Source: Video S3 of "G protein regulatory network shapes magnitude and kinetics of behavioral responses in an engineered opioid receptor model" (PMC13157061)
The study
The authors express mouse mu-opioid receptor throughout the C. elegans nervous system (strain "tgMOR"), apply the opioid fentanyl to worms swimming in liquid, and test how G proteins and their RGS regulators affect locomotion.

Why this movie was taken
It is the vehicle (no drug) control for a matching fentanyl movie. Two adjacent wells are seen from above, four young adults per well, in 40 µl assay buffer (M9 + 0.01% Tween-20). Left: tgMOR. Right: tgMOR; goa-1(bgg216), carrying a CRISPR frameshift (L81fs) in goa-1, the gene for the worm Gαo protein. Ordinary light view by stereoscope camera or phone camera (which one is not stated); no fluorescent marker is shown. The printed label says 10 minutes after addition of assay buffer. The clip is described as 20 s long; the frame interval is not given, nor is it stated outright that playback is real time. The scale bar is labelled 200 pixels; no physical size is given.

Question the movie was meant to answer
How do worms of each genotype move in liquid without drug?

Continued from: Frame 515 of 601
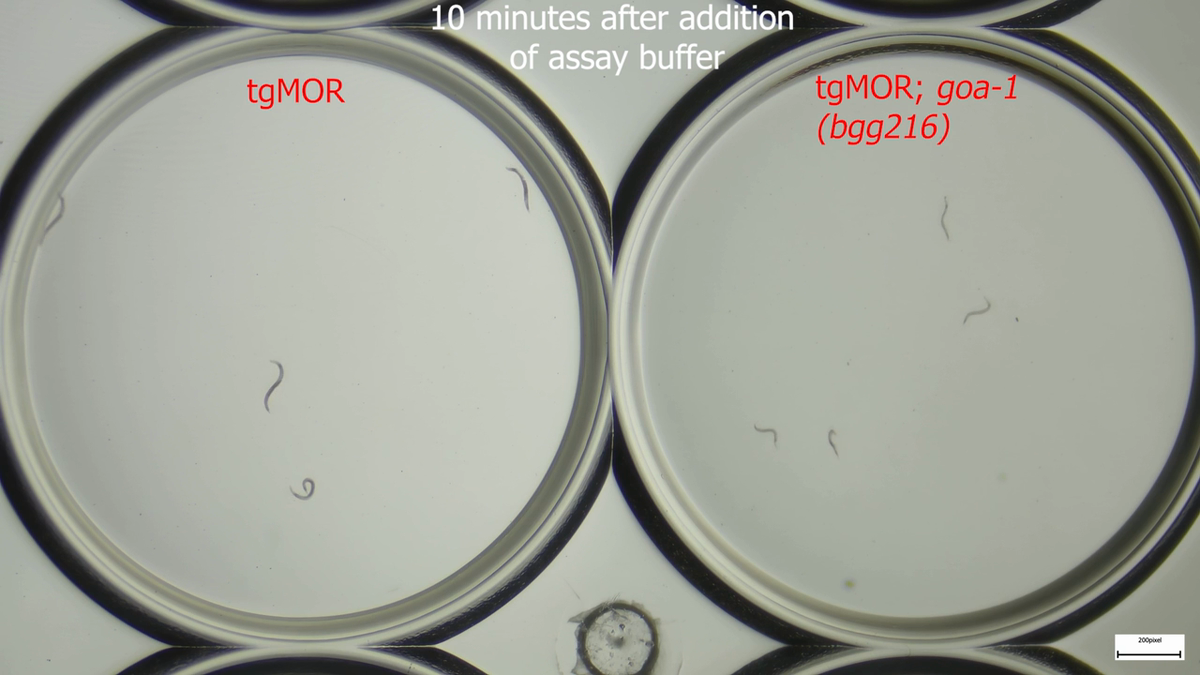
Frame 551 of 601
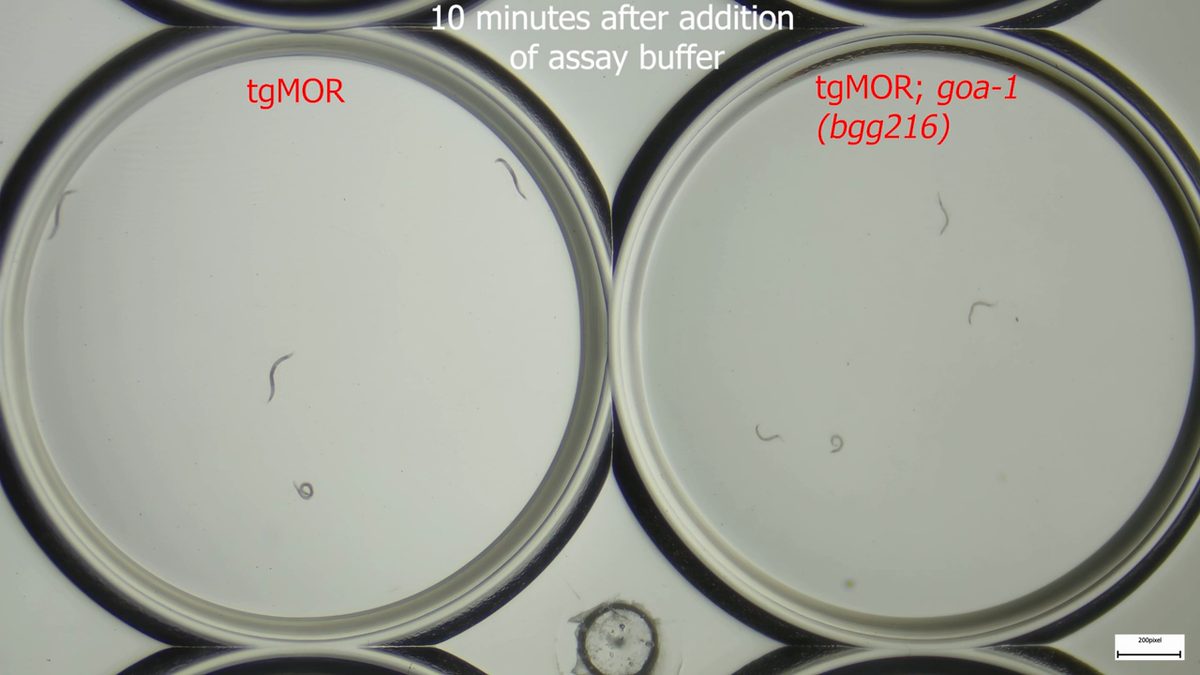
The tgMOR motor circuits in three worms hold steady, individual tempos, while goa-1 worms take longer to pass from one bend to the next. The worm above the ring returns to similar S-shapes at frames 515 and 539, and again at 527 and 551: 24 frames, or 1.25 Hz if playback is real time. The shared-wall worm beats deeply again and repeats its bends every 18-20 frames, near 1.6 Hz, until its last bend is shallower. The ringed worm closes its free end inward by about frame 529 and barely relaxes it by 551.

The leftmost goa-1 worm needs about 18-24 frames to go from arch to U, only half a cycle. The lowest extends by frame 527, curls at 533 and stays nearly or fully ringed from 539 to 551. Persistent excitation or late inhibition would explain both delays, though the ringed tgMOR worm shows that coiling alone is not diagnostic. The uppermost bends more deeply around frame 545, so its shallow bending was a temporary state; its cycle stays near 24 frames.

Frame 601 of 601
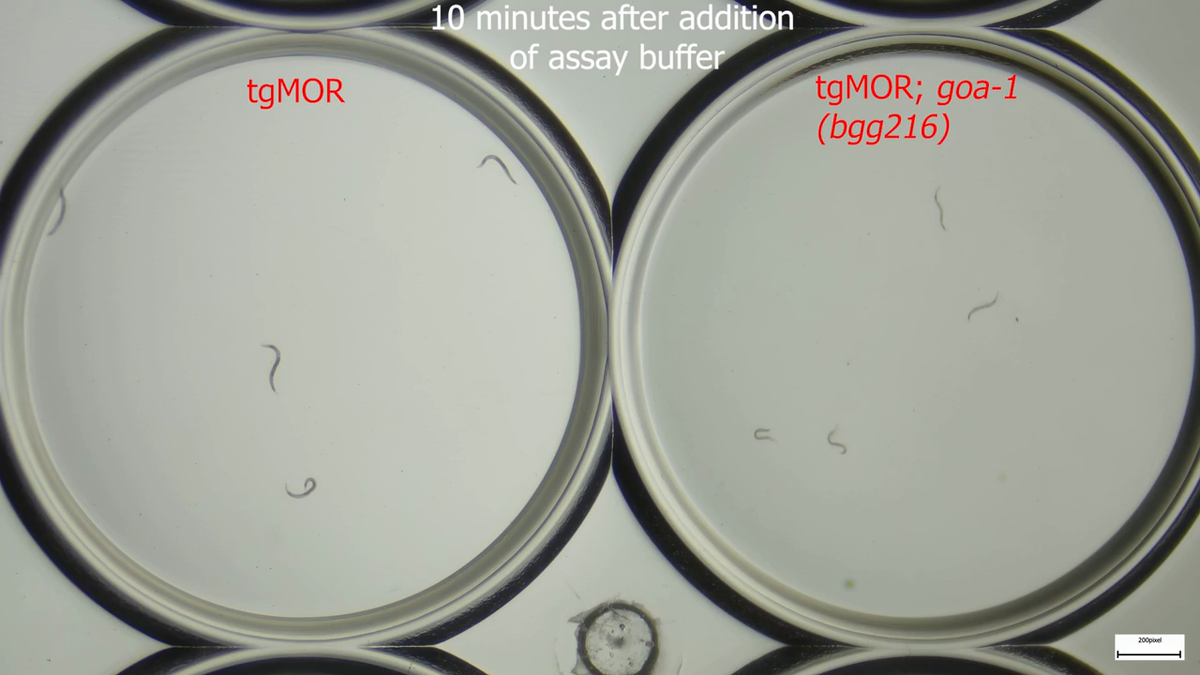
Both genotypes finish with working, drug-free motor circuits, so receptor expression alone has not silenced swimming. The tgMOR worm above the ring keeps an even cycle of 20-22 frames, about 1.4 Hz if playback is real time, slightly faster than before, and the shared-wall worm also repeats its deep arch about every 20. The outer-wall worm breaks off instead. It flattens near frame 557, then its leading end hooks sharply and stays hooked until about 593, more than a second, while the body makes no progress along the glass. A one-sided contraction at the head end, perhaps a turn or a response to the wall, has suspended its rhythm. The ringed worm extends its free end until about 587, then curls it inward by 601, its loop persisting throughout.

The lowest goa-1 worm stays ringed through 559, opens by 568, then hooks and reaches an S by 601. The leftmost straightens by 576, then a tight bend enters from its trailing end and folds it into a U as it slips back, so it has probably begun to reverse.

Across the clip, goa-1 worms show deep, slow bending, changes of swimming direction and sometimes prolonged coils rather than faster beating. That fits lost Gαo restraint, but four worms per well cannot establish it, and without agonist, opioid signalling through GOA-1 remains untested here.

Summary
Each worm swims by contracting body-wall muscle on one side while relaxing the other, and relaying the bend along the body. From other work, GOA-1 (Gαo) restrains acetylcholine release in this circuit. Times assume real-time playback (601 frames in 20 s).

Three tgMOR worms alternated sides, typically every 20-23 frames per cycle (1.3-1.5 Hz), and their travelling bends always ran the same way along the body. There were interruptions. The shared-wall worm went nearly straight around frames 45-61 (1.5-2 s), 100-107 (3.5 s) and 245-253 (8.3 s). Its wellmate made probable steering turns at about 2.7, 4 and 14 s. The outer-wall worm was nearly still for the first 2 s and held its leading end hooked around 561-593 (19 s). The fourth kept a coil or hook throughout, moving its free end without switching sides.

The goa-1 worms also alternated, with deeper bends and slower cycles: about 28 frames in the uppermost (1.1 Hz), 32-34 in the central (0.9 Hz) and 46 in the leftmost (0.65 Hz). They also changed direction. The uppermost passed bends from its trailing end at 23-67, 139-179 and 245-273, slipping backward each time, then coiled and swam forward. The central worm did so at 389-443, ending in a figure-eight. The lowest held loops around 271-291 (9-10 s), 420-452 (14-15 s) and 539-559 (18-19 s), then opened quickly, so its muscle could relax. Persistent excitation or late inhibition probably delayed release. All worms could still move at 20 s.

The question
Partly answered. Without drug, tgMOR worms mostly swim with regular, one-way bends (226-248 and 341-361, for example), although one of four stays coiled (1, 253, 601). The goa-1 worms remain active, with tighter bends, prolonged coils and probable backward swimming (139-179, 389-443). They do not beat faster: the three that could be timed were typically slower than the tgMOR swimmers, though the uppermost came close around 335-367. More reversals, deeper bends and coiling match crawling goa-1 mutants in other work, but those also bend more often (PMC8947233), which is not seen here. Four worms per well, uncertain head identity and unconfirmed playback speed limit the comparison. Without a strain lacking the receptor, its own effect cannot be isolated, and fentanyl's action is not tested in this clip.

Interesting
1. The goa-1 worms look smaller throughout (1, 601), about three-quarters of tgMOR body length. Lost Gαo could reduce growth or feeding, or shift developmental timing; slow growth is reported in goa-1 mutants (PMC8947233). Age mismatch is possible. The difference is clear, its cause uncertain. Measure length and pumping in synchronised worms, with goa-1 rescue and goa-1 without the receptor.

2. The goa-1 worms repeatedly change swimming direction, while the three tgMOR swimmers never visibly do. Backward bends followed by a coil and forward swimming resemble the reversal-turn-forward sequence of crawling worms (PMC4653917). Loss of Gαo may favour the backward circuit. Reversals and slow cycles would also help explain why, between frames 1 and 601, the swimming tgMOR worms shift roughly two body lengths but goa-1 worms from almost none to about one and a half. Confidence in the direction changes is high for the uppermost and central worms, moderate for the other two. Identify heads at higher magnification, score reversals in many worms, then restore GOA-1 in command interneurons, cholinergic or GABAergic motor neurons.

3. One tgMOR worm keeps a one-sided coil for 20 s while moving its free end. It could reflect biased motor drive, injury or variable transgene expression. The behaviour is clear, the cause unknown. Film longer, score non-transgenic siblings, and image calcium in motor neurons and muscle.

